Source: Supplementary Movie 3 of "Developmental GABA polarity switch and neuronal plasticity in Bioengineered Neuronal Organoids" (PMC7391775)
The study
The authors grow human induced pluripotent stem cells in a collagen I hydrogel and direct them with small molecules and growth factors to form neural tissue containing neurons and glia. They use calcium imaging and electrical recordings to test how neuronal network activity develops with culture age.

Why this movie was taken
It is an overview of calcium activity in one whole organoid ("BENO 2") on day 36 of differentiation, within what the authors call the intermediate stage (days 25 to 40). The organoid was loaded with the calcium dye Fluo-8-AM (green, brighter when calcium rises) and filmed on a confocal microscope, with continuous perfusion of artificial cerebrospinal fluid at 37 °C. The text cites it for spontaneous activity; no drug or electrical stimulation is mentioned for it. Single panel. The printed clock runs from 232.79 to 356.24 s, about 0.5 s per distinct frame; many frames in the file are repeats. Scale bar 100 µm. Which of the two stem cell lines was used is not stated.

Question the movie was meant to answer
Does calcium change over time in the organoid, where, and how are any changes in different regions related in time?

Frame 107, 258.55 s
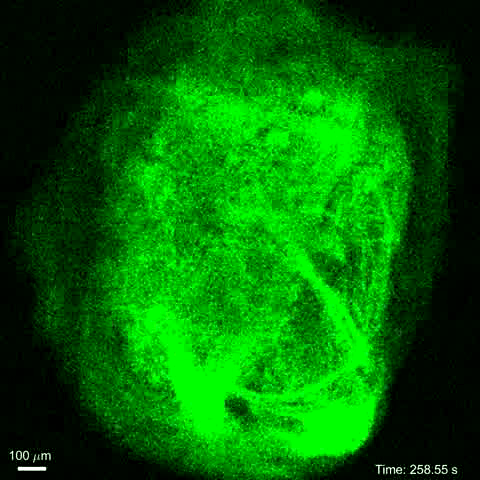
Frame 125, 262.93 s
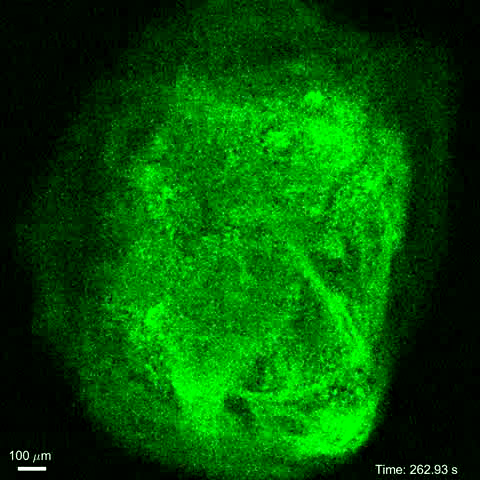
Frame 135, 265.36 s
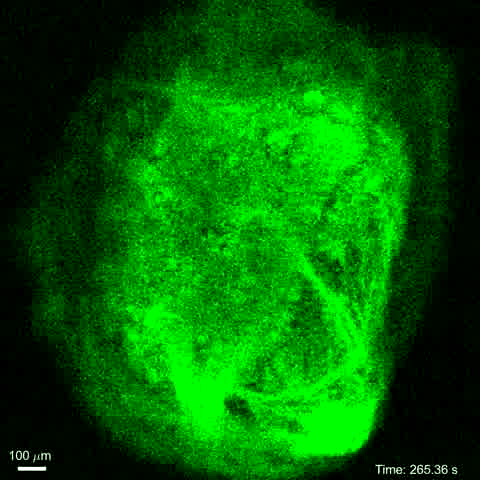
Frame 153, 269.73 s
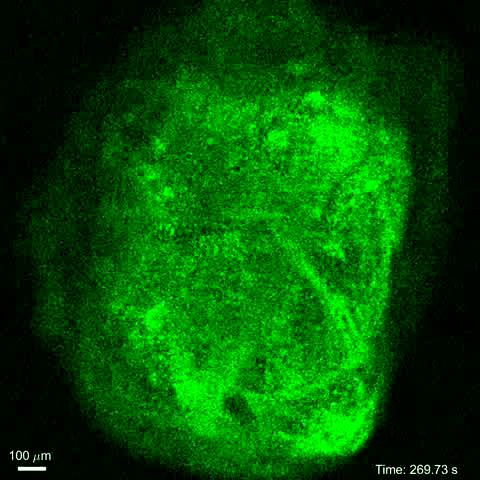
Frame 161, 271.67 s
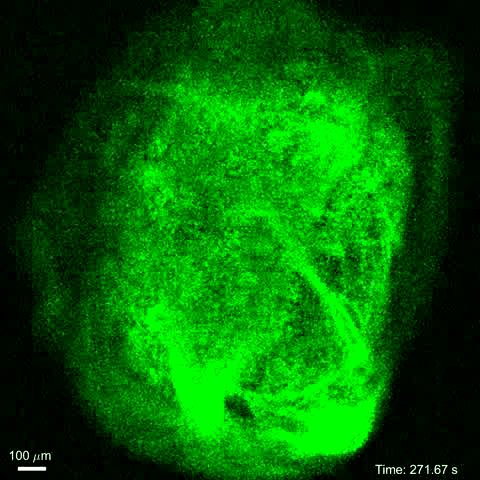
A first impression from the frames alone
Bursts come as a decelerating train that stops, while each burst still recruits most of the tissue. Seen: at least 25 s of quiet, then six network bursts at intervals of about 6.8, 6.3, 8.7, 11.7 and 15 s, then about 49 s without another. The sixth burst still recruits most regions and again reaches about 1.6 times rest. Known: clustered network bursts (superbursts) occur in other neuronal cultures. Inference: a slow process makes ignition rarer without damaging conduction or recruitment. Candidates are sodium-pump hyperpolarization, slow potassium currents, slow vesicle recovery or a transient neuromodulatory drive that wears off. At day 36 this would mean the network already has two timescales, one within bursts and one across the train. With only one train, chance timing, light damage and dye effects remain possible.

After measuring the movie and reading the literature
Slowing train of tissue-wide bursts, then silence
In one 36-day-old human neural organoid, six calcium bursts lit nearly the whole tissue at mostly lengthening gaps and then stopped for the last 49 seconds, a kind of burst train already plotted in the same paper's electrode recordings and known from rodent cultures.

What cannot be tested here comes first: whether such trains recur, whether they always slow, whether laser light contributes, and which cellular process is responsible. There is one train, in 1 of 3 movies. The other two, from another and younger organoid, show two events each and no train.

What is seen is clear. A d36 organoid is quiet for 25 s, fires six bursts, and stays quiet for the last 49 s. Six of six bursts are tissue-wide. The gaps are 7.3, 6.3, 8.3, 11.7 and 15.5 s. The slowing starts only after the second gap and is statistically fragile: exact one-sided p = 0.042, but 0.17 if any one of the last three gaps is dropped. At the clip's mean rate a 49 s silence would occur 9% of the time. A detector that finds every burst finds no burst of comparable size in either silence, though it would miss quarter-size events.

Recruitment does not run down. A fresh step covers 97% of the area in burst 1, 76% in burst 2 and 94% in burst 6, whose map correlates 0.94 with the first. Peaks of 1.49-1.65 times rest tend slightly downward and partly reflect summed calcium. The baseline returns within 1%, against bleaching or overt damage.

The best reading is a superburst, a cluster of network bursts. The source's electrode plots, which do not use this dye, show the same organisation: at d35, 1 of 4 organoids has a four-burst train then silence and 2 of 4 have a pair then silence; at d42, 2 of 4 show widening gaps (read by eye). Against a general rule, the other two d42 organoids do not show it, the d35 train has near-constant gaps, and all these trains are faster. The passages read do not discuss slowing or silence.

The kind is known: rat cortical cultures pass through a phase of trains of about 4-12 bursts separated by burst-free minutes. What is left is one whole-tissue view in a human organoid, with recruitment preserved while gaps mostly lengthen.

So the observation stands and the interpretation stands in part. Preserved recruitment is shown. A slow process behind the lengthening gaps is plausible (about 0.55), and no named mechanism is favoured. Unreported stimulation is unlikely, since the gaps do not fit the paper's 30 s schedule and the text treats the movie as spontaneous. Long low-light recordings with matched electrodes would decide it.

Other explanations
1. Chance order or spacing, about 0.15 for clustering and about 0.35 for the slowing. For: fragile p, 22% of random sequences have at least 3 of 4 increases, and a 49 s gap has probability 0.09 at the mean rate. Against: six random times fall within 49 s in 4% of simulations; also requiring minimum gaps of 6 s gives 0.0003, but that test was chosen after seeing the data.
2. Laser or dye effect, about 0.05, untested. Against: baseline recovers, Movies 1 and 2 have no trains, and electrode data have trains.
3. Unreported stimulation or drug/perfusion change, about 0.05, untested. For: the paper evokes such events with electrodes, glutamate and GABA; Fig. 4g responses are irregularly spaced; PTX gives burst trains in late-stage organoids (Fig. 4i); in all three clips the first event falls about 22-28 s after the start, which may be editing. Against: gaps do not fit the 30 s schedule; the text cites the movie for spontaneous events; PTX/saclofen reduced these events at this stage.
4. Focus, motion or display artefact, below 0.01. Abrupt rise, several-second decay and similar maps exclude it.

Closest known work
Nearest: PMC1420316 (opened passages; rat cortical cultures): early 'superbursts', trains of about 4-12 bursts with several burst-free minutes between. Same: train plus silence early in development. Differs: described as periodic, usually with fewer spikes in successive bursts; 2D rodent.
PMC7391775 (source, opened): electrode trains with silence (d35) and widening gaps (2 of 4 at d42). Differs: faster, no whole-tissue view, not analysed.
What is left as new: one whole-tissue calcium view of such a train in one d36 human organoid, with recruitment kept as gaps mostly lengthen.
PMC5665536 (opened passages): inter-burst gaps of tens of seconds; model gives astrocytic transmitter recycling the ~10 s scale and DHK slows bursting. A candidate slow variable; no slowing train in the passages read.
PMC5802926, PMC3770920 (opened passages): superbursts in hippocampal cultures with faster inner rhythm.
PMC6739638 (opened passages): synchronised calcium bursts in cultures dissociated from human organoids; no train structure in the passages read.
PMC5487389 (opened passages): after-hyperpolarisation following GDPs peaks near 0.7 s, seemingly too fast alone for these gaps.
PMC11589196, PMC5296784 (not opened; abstracts): synaptic depression fragments human network bursts; sodium pumps slow spinal rhythms.

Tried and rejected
Bleaching or lasting calcium rise: baseline returns within 1%. Clipping as cause of equal peaks: rarely clipped pixels agree. Recruitment shrinking along the train: not found. Bursts hidden in the silences: none of at least burst-2 size; quarter-size events are below detection. Bottom-to-top wave: part-lit frames fit raster scanning, so not used. Residual calcium versus following gap: discarded, since residual falls simply because gaps lengthen. Fresh rise growing with gap: not significant. Sub-frame timing from scan rows leaves rho and p unchanged. Trains in Movies 1 and 2: absent.

